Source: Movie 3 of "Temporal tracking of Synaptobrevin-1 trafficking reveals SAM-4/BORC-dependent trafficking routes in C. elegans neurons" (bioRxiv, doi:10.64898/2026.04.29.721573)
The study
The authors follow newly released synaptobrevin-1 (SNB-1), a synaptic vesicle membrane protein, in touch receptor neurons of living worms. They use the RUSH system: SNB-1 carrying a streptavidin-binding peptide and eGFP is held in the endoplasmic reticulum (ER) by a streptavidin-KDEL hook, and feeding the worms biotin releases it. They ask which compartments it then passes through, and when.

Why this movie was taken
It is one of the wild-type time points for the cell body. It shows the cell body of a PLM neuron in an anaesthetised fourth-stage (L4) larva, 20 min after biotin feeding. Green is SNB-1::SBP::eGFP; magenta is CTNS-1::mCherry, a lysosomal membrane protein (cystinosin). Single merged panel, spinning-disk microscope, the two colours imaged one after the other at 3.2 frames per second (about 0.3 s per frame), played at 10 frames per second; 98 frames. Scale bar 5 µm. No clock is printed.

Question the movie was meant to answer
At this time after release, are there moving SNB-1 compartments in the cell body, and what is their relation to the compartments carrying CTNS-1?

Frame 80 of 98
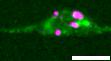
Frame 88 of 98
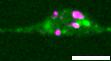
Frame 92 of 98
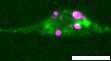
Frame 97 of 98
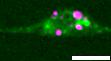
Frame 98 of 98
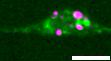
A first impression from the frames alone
Oval lysosome leaves its tubule, and the remnants look like separate blobs. Seen: a long tapering CTNS-1 strand is present at frames 86-89. By 92 the lysosome has begun moving away and the strand is no longer a line. A blurred patch stays behind on the old route while the gap widens through 98, and the middle segment, elongated at 89, looks like a compact spot at 92-98. Inference: loss of a continuous strand, a patch that does not follow, and a rounder middle segment together fit a tubule that broke and beaded. Earlier in the movie the thread also vanished, but always with the stub still on the lysosome; here the stub goes too. Against this, the middle spot was also compact at some early frames (12, 17), so focus changes remain possible.

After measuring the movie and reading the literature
Lysosome shifts, leaving membrane behind
In one worm neuron, a lysosome with a thin membrane thread attached shifts by half a micrometre and leaves the base of the thread behind, but one focal plane and two frames with a clear gap cannot show whether the thread broke.

Not decided, first: whether the membrane thread was ever continuous with the lysosome, and whether the cluster moved in depth. Neither can be tested from one plane. All that follows concerns one event in one cell, with a clear gap in two of seven frames.

In this wild-type PLM cell body an oval lysosome tapers into a thin CTNS-1 strand that curves toward a smaller lysosome; Figure 1B displays the strand without comment. The reader proposed that it broke and beaded at frames 86-98.

The displacement is real. Between frames 91 and 98 the oval moves 0.46 µm, against at most 0.16 µm in earlier 8-frame intervals, while the left of the cell shifts 0.05 px. Its left taper ends at 0.55-0.58 µm, below the earlier range of 0.73-1.15, and a patch stays on the old site. The trough between them falls to 26, beside a patch of about 60, only at frames 97 and 98; before that the two are still joined at this resolution. Movement as such is ordinary here: two other lysosomes wander over 4 px during the movie, though more gradually.

The breaking and beading are not supported. The strand is normally near the display floor, and its minimum after frame 92 is as high as in most earlier windows. The middle spot was compact in a third of earlier frames and its summed signal is unchanged.

The patch was probably there before. With the oval's later shape placed at its earlier position, a residue remains at the stub, near the later patch but brighter (94 against 60) and displaced by 1-2 px. Only one earlier window was tried. A lysosome sliding off a stationary element fits best, and that element could be a severed tubule base or a separate compartment.

In the same frames the large lysosome above extends an arm along the green body, ending in a bead at 97-98, with total CTNS-1 constant. The bridge between large lysosome and oval dims, but within its earlier range. One local rearrangement or a roll of the cluster would both fit.

No other movie shows a lysosome leaving its strand (0 of 5). Movie 17 (unc-11) shows a related separation of a CTNS-1 strip that persists for at least 24 frames, but it begins with a shift of the whole profile and is a mutant.

Lysosomal tubules in worm touch neurons, and their severing, are known. What is left is one ambiguous instance in a wild-type soma. Volumetric recording, with photoactivation of CTNS-1 in the oval before such an event, would decide it.

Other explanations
A. True scission at the lysosome-tubule neck (25%). For: Figure 1B shows a taper into a continuous-looking strand; final taper shorter than its whole earlier range. Against: clear gap in 2 frames only; no continuity test.
B. Scission with beading along the strand, as the reader proposed (5%). For: middle spot slightly brighter, compact in 5 of 7 frames. Against: compact in 34% of earlier frames, integrated signal and on-route minimum unchanged.
C. Local tilt or focus change of the right-hand cluster (18%). For: arm and oval change in the same frames; one plane. Against: round lysosome keeps width (1.13 to 1.14 px) and intensity, green body stays put, total signal constant. But those controls do not measure depth in the cluster itself, so this is not excluded.
D. Drift, bleaching, compression or colour lag (2%): left-cell shift 0.05 px, total signal constant, one channel used.

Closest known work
Nearest opened: PMC10002637 (passages). In C. elegans touch neurons, loss of rme-8, bec-1, vps-15 or dyn-1 accumulates long autolysosomal tubules; severing by dynamin is part of the accepted reformation pathway. Same neuron class and kind of structure. What is left as new is small: one candidate separation seen in time, in a wild-type PLM soma, with CTNS-1.
PMC11081264 (passages opened): CTNS-1 compartments and their transport in PLM; no soma tubule separation in those passages. Abstract openings only: PMC5412567 and PMC11188082, PMC6697732 and PMC8632344, on endosomal or lysosomal tubulation and fission.

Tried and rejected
Route kymograph as evidence of strand loss: no change outside the earlier range. Middle-spot shape as evidence of beading: inside the earlier range. Bridge loss: inside the earlier single-frame range. Whole-cell drift, duplicate frames and bleaching: rejected. First scale estimate (0.625 µm/px) was a detection error replaced; its micrometre values are not used. The arm box in a check overlaps the edge of the large lysosome, so the line profile of a check was used as well. In the first version of this report the Movie 17 fall was given as 80-171 to 12-17; that start was inflated by movement at frame 169 and is corrected here. Not done: template test on further earlier windows; exact frame match to Figure 1B; full-length measurement of Movies 2, 4, 15 and 18.

